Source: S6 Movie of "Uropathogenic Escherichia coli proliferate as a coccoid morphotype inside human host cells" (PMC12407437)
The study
The authors infect cultured human bladder epithelial cells (PD07i) with the cystitis strain UTI89 and use live fluorescence microscopy to follow growth, division and division-related proteins in single bacteria inside the host cells.

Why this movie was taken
It is part of the section on the Min system, which helps position the division site in E. coli and is sensitive to cell size and shape. The intracellular UTI89 bacteria express EYFP-MinD from an IPTG-induced plasmid. The single greyscale panel shows EYFP-MinD only: brighter means more MinD. No separate host-cell or bacterial outline marker is shown. Imaging was at 37 °C and 5% CO2 with HILO illumination, starting at least 6 h after infection; the methods describe drift correction, background subtraction and denoising of such sequences. The printed clock runs from 0 to 168 sec over 25 frames, about 7 s apart. Scale bar 1 µm.

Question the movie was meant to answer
How is MinD distributed in bacteria inside bladder cells, and does that distribution change over seconds to minutes?

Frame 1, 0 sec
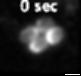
The system is a tight cluster of what look like four UTI89 bacteria inside a bladder epithelial cell, each using the Min proteins to find its middle. From work in rod-shaped E. coli, ATP-bound MinD binds the inner membrane cooperatively and recruits MinC, which blocks FtsZ ring assembly. MinE triggers ATP hydrolysis and releases MinD, which reloads with ATP in the cytoplasm and rebinds at the far pole. Repeated every minute or so, this keeps average inhibition lowest at midcell. The movie tests whether that cycle survives in short intracellular cells, where length barely exceeds width and the long axis is poorly defined.

At this moment MinD is strongly polarised in two cells. In the roundest bacterium, only about 1.2 µm across, it forms a bright crescent along the side facing its neighbours, leaving a weaker signal over the rest. The adjacent, more elongated cell carries a cap at its outer end. The crescent and cap shapes fit membrane-bound MinD, with the weaker signal probably cytoplasmic and out-of-focus protein. The other two cells are dimmer, perhaps through lower plasmid expression or a deeper position. One frame cannot separate an oscillation caught mid-cycle from a fixed cap, and without an outline marker, a rod seen partly end-on could also look round.

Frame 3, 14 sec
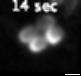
MinD is being redistributed within seconds, so the fixed-cap reading no longer holds for several of these bacteria. In the roundest cell, the crescent slides around the membrane, from the side facing its neighbours toward the lower edge and partly up the far side; its middle moves roughly a tenth of a turn in 14 s. The crescent stays continuous instead of vanishing and reforming opposite. Probably MinD-ATP binds ahead of its leading edge while MinE releases MinD behind it. With no clear long axis, such a wave could travel around the cell instead of going pole to pole. Physical rotation of a round cell could look similar.

The dimmer cells are active too: one loses MinD at its inner end and gains it along its outer rim, and the other shifts signal to its opposite side while its outline changes little, which favours protein relocation over cell turning. The brighter elongated cell keeps MinD at the same end, spreading somewhat along one flank, so neighbours are not in step.

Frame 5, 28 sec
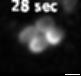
At least one bacterium now shows MinD returning, as expected of a true oscillation. The dim cell bordering the round one, which had already switched sides, holds MinD along the edge next to the round cell until 21 s. By 28 s it has cleared that edge and gained MinD at the opposite, inner end. Its outline barely turns, so release and rebinding explain this better than cell rotation.

The other dim cell concentrates MinD into a tight outer cap at 21 s, then loses it by 28 s, leaving signal spread more evenly. In rod-shaped E. coli, MinE at the zone's edge shrinks it toward the pole before release; the same is probably happening here. The elongated cell's cap also weakens and spreads along its lower edge, perhaps starting its own release.

The round cell's crescent extends up the far side at 21 s, then withdraws to its lower, neighbour-facing side. This weakens my earlier one-way wave reading; the crescent may rock or stall.

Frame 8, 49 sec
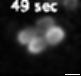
The Min cycle is running repeatedly in the two dim cells, which now look like true oscillators. The outermost dim cell loses signal from its outer end at 35 s as its inner side brightens, though that strip overlaps its neighbours. By 49 s it has rebuilt an outer cap, 28-35 s after the one seen at 14-21 s. The dim cell bordering the round one holds MinD at its inner end at 35 s, fades there, and regains it along its outer rim by 49 s. A cycle of this length is close to those reported for rod-shaped E. coli, about 46 s at 30 °C with a range of 37-66 s (PMC11613459).

In the round cell, MinD's crescent climbs the neighbour-facing side by 42 s, then becomes a broader, weaker arc over the top and far side within 7 s. The whole outline is more evenly lit at that moment, so MinD is probably being released and rebinding as the first side-to-side transfer begins. The shift reverses its initial direction, so the Min pattern is probably not locked to one axis; sampling cannot exclude sliding in that last step.

The elongated cell stays polarised at its outer end, so the release I suggested at 28 s did not follow through.

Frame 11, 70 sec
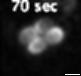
MinD in the round cell completes its first transfer from the neighbour-facing side to the far side. It gathers into a strong crescent on the upper far side by 56 s, while the side facing its neighbours has dropped to about half its 42 s level. The crescent's middle has moved almost a third of the way around the cell in 14 s, over the top, with the broad, weaker stage in between. MinD extends down the far side by 63 s, then weakens there and retreats upward by 70 s, so after the transfer the crescent only shifts back and forth within its new side and does not circle steadily.

The dim cell bordering the round one makes another side-to-side transfer. MinD collects on the edge beside the round cell by 56 s, disperses by 63 s, and is concentrated at the opposite, inner end by 70 s. Similar edge and inner-end states occurred at 21 and 28-35 s, giving a rough period of 35-40 s. The outermost dim cell loses its outer cap by 63 s, then brightens along its upper and inner side. Light from the two adjoining cells may add at their contact, but the outer-end losses support release within each.

The elongated cell now shows MinD along both its outer flank and inner end, with a dimmer centre. This may be the start of a slower transfer, though its outer cap persists.

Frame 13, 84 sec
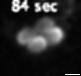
The elongated cell finally transfers its MinD, so its long-lived outer cap was not permanent. MinD still lines its outer flank and inner end at 77 s. By 84 s the outer end has dimmed, and a strong crescent caps the inner end and wraps onto the side facing the round cell. This supports the slow transfer suggested at 70 s. The flank stage looks like movement along the membrane rather than a clean pole-to-pole jump. One transfer does not yet show a regular cycle. The two brighter cells may carry more MinD relative to MinE, and Min models give longer periods when MinE is scarcer. Another possibility is irregular switching: in short E. coli that overexpress MinD and MinE, the proteins stay in one half for variable times and then switch quickly (PMC3854456).

The dim cells switch together between 77 and 84 s. MinD leaves their shared contact as the outermost cell rebuilds its outer cap, 35 s after the last, and its neighbour becomes diffuse with slightly more signal beside the round cell. Their periods therefore stay near 30-40 s.

In the round cell, MinD tightens on the upper far side by 77 s, then extends down that side and along the top, still without circling.

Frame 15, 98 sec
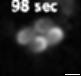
MinD completes another transfer in the dim cell bordering the round one. It gathers on the outer edge beside the round cell by 91 s, while the inner side darkens. By 98 s it lines the opposite edge as an arc curving to the inner end. These states recur about 35 s and 28 s after their last appearances, so release and rebinding are keeping a steady rhythm. The outermost dim cell narrows its outer cap by 91 s, then spreads and weakens it by 98 s, probably as MinE begins releasing it.

The elongated cell holds its new inner-end position. MinD clears further from its outer end, and the crescent extends along the side facing the round cell toward the lower flank, leaving a dim interior as expected for membrane-bound protein. No return transfer is visible, consistent with its slower switching.

In the round cell, MinD withdraws from the far side to the top by 91 s, then reaches slightly back toward the far side. These are small shifts within the side it has held since 56 s, with no return transfer.

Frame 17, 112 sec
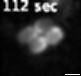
MinD begins to leave the membrane crescent in the round cell, after about 55 s on the far and upper sides. The crescent stays tight across the top and far side until 105 s, but by 112 s a bright upper patch and a weak far rim remain, and the rest of the cell has brightened by roughly a quarter. MinE-triggered release into the cytoplasm, with some rebinding toward the neighbour-facing side, probably explains this better than the crescent rocking as one unit. A similar broad, weaker stage came before the far-side crescent at 49 s, so release may precede each switch.

The elongated cell appears to begin its return transfer. Its MinD retracts from the inner end's left shoulder and spreads along the flank facing the round cell, reaching the outer end by 112 s, so the flank route recurs.

The outermost dim cell empties its outer cap by 105 s and loads its inner side, while its neighbour concentrates MinD at its own inner end. Both therefore face their contact again, much as near 35 and 70 s. Similar periods could maintain this alignment without coupling.

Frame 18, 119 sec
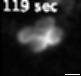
MinD in the round cell rebinds on the side opposite the one it has just left, completing its return to the side where the movie began. The top and far side are now dim, and a strong crescent lines the neighbour-facing side and curves along the lower edge. Because the signal was spread more evenly at 112 s, release through the cytoplasm followed by cooperative rebinding explains this better than sliding or cell turning. MinD had left this side between 42 and 56 s and then stayed on the top and far side for about 60 s, after at least 42 s here, so a full cycle probably takes about 100 s or more. The shifts of the crescent in between were movements within one long half-cycle.

The dim cells swap together again. The outermost one rebuilds its outer cap, 35 s after 84 s, with MinD extending along its lower edge, while its neighbour clears its inner end and gains MinD beside the round cell.

The elongated cell keeps MinD on its inner end and flank, and its outer end weakens slightly, so the return suggested at 112 s has not advanced. Light from it and the round cell probably adds at their contact, exaggerating the brightness there.

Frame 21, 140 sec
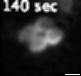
MinD finally leaves the elongated cell's inner end, so the return transfer that stalled earlier is now under way. The inner cap stays bright through 126 s and narrows by 133 s as the outer end begins to brighten. By 140 s the cap has dispersed into a diffuse signal, strongest along the flank and outer end. MinD therefore held the inner end for about 50 s, after at least 70 s at the outer end, so this round trip takes at least 120 s, several times longer than in the dim cells. MinE-driven release probably overtakes rebinding only late in each stay.

The dim cells complete another transfer while their slower neighbours do not. The outermost cell tightens its outer cap by 126 s, 35 s after 91 s, then becomes diffuse before gaining signal on its inner side. Its neighbour goes from the edge beside the round cell, through a diffuse stage, to an arc on the opposite edge, favouring release over rotation.

In the round cell, MinD thins on the neighbour-facing side and extends along the lower edge toward the far side, so the crescent still shifts around the membrane within a half-cycle.

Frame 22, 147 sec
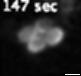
MinD completes its return to the elongated cell's outer end. A membrane rim now lines that end and curves up the flank facing away from the round cell, while the interior and the flank toward the round cell dim. This rim replaces the diffuse signal of 140 s, so rebinding took about 7 s after the long hold at the inner end. A patch near the inner end remains, but it may belong to the adjoining dim cell.

In the round cell, MinD reaches the far side as the neighbour-facing side clears, and the outline changes little. The crescent had crept along the lower edge from 119 to 140 s, yet now the rim signal is at its most even, with only a weak lower and far-side arc and a fairly bright middle. MinD is therefore probably released and rebinding in this last step, as around 49 and 112 s, even if binding ahead and release behind moved it along the edge before. Around 42-56 s the crescent crossed over the top, so the route probably varies.

The dim cells keep MinD mainly at their inner sides, with no new transfer.

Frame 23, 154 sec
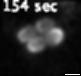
MinD in the outermost dim cell completes another transfer, leaving its inner side and rebuilding the outer cap 35 s after the one at 119 s, so this rhythm has held across several cycles. The bright strip at its contacts fades at the same time. The patch I left unassigned near the elongated cell's inner end therefore probably belonged largely to this dim cell, although late clearing by the elongated cell could contribute.

The dim cell bordering the round one still holds a distinct MinD arc on the edge away from the round cell, with only its innermost part fading. It has not swapped as it did at 119 s, which favours independent oscillators.

In the round cell, MinD spreads from the far side onto the top as the lower edge dims, re-forming a crescent on the upper far side. It last arrived on the far side at 49-56 s and has done so again at 147-154 s, which gives a cycle of about 100 s. The elongated cell keeps MinD at its outer end, while its flank toward the round cell weakens.

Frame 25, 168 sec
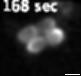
MinD appears to start its next transfer in the elongated cell, moving from the outer end up the flank facing away from the round cell. By 168 s it forms a crescent reaching the inner end, with a dim interior. The cell looked much the same near 70 s, about 98 s earlier, which supports a repeated flank route. Its stays are uneven, however: MinD has been back at the outer end for only about 20 s, against at least 70 s there at the start, so this cell may be switching irregularly instead of keeping a fixed period.

In the outermost dim cell, MinD tightens into an outer cap at 161 s, 35 s after the one at 126 s. By 168 s MinD has left it and formed a faint inner arc. Its dim neighbour clears the arc through a diffuse stage and loads the edge beside the round cell, so both still oscillate but with shifted timing.

In the round cell, MinD condenses into a compact, very bright upper far-side patch while the rest brightens slightly. MinE is probably shrinking the zone before release, as near 112 s, but no reversal is seen before the movie ends.

All four bacteria thus redistribute MinD over seconds to minutes, each at its own pace.

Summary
Four clustered UTI89 bacteria inside a bladder cell keep moving MinD around their inner membranes. In work on rod-shaped E. coli, MinD-ATP binds the membrane cooperatively and recruits the division inhibitor MinC, while MinE triggers MinD release. Repeated switching leaves midcell least inhibited on average.

The outermost dim cell rebuilt its outer cap near 49, 84, 119 and 154 s, a steady 35 s rhythm. Its dim neighbour swapped sides with a cycle of about 37 s. In the round cell MinD kept to the neighbour-facing side until 42 s, crossed over the top to the far side by 56 s, and stayed there until about 105 s. It spread out at 112 s, formed a neighbour-facing crescent by 119 s, crept along the lower edge (140 s), and was back on the far side by 147-154 s, about 98 s after its first arrival. The elongated cell held MinD at its outer end for at least 70 s, transferred it to the inner end by 84 s, returned it by 147 s, and appeared to begin again at 168 s.

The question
MinD is unevenly distributed, mostly as crescents or caps along one side or end of each bacterium, and this distribution changes within seconds and reverses over tens of seconds. For this cluster the movie answers clearly: the elongated cell at 49, 98 and 154 s and the round cell at 42, 98, 126 and 168 s show it, with outlines changing little. The movie answers only partly how the oscillation works and how general it is. MinE, FtsZ and cell outlines are unseen, EYFP-MinD is plasmid-expressed, neighbours overlap, and four cells without a comparison outside the host cannot show whether these rhythms are typical or place division correctly.

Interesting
1. Neighbours keep different rhythms: 35-37 s in the dim cells, against about 100 s in the round cell and 100 s or more, with uneven stays, in the elongated one. Rods at 30 °C are reported near 46 s (PMC11613459), so the bright cells are the unusual ones. A higher MinD:MinE ratio could slow them. Alternatively, they may be switching irregularly, as short cells overexpressing MinD and MinE do (PMC3854456). Gentamicin, used in this study's infection assay, also lengthens the period in rods (PMC2749335), but exposure here is unknown. I am confident that the rhythms differ, but not of the cause, since few slow cycles were seen and depth also affects brightness. Vary IPTG, or tag native MinD and MinE, and compare stay times with level and cell length over longer recordings.

2. MinD in the round cell crept along the membrane within each stay, then crossed in about 7-14 s through a broad, weaker stage (49, 112 and 147 s). The first crossing went over the top, and the last followed a drift along the lower edge. A nearly round cell may not fix the oscillation axis, and spherical mutants are known to change oscillation direction (PMC1484588); this could make the division plane variable. Confidence is moderate, because a tilted rod could look similar. Image in 3D with a membrane marker and FtsZ, following cells to division.

3. The dim cells faced their contact together near 35, 70 and 112 s, but the cell bordering the round one left first at 98 s and was about 7 s late at 154 s. Slightly different independent periods probably explain this; coupling is unlikely. Longer, faster recordings of touching and separated pairs would test it.

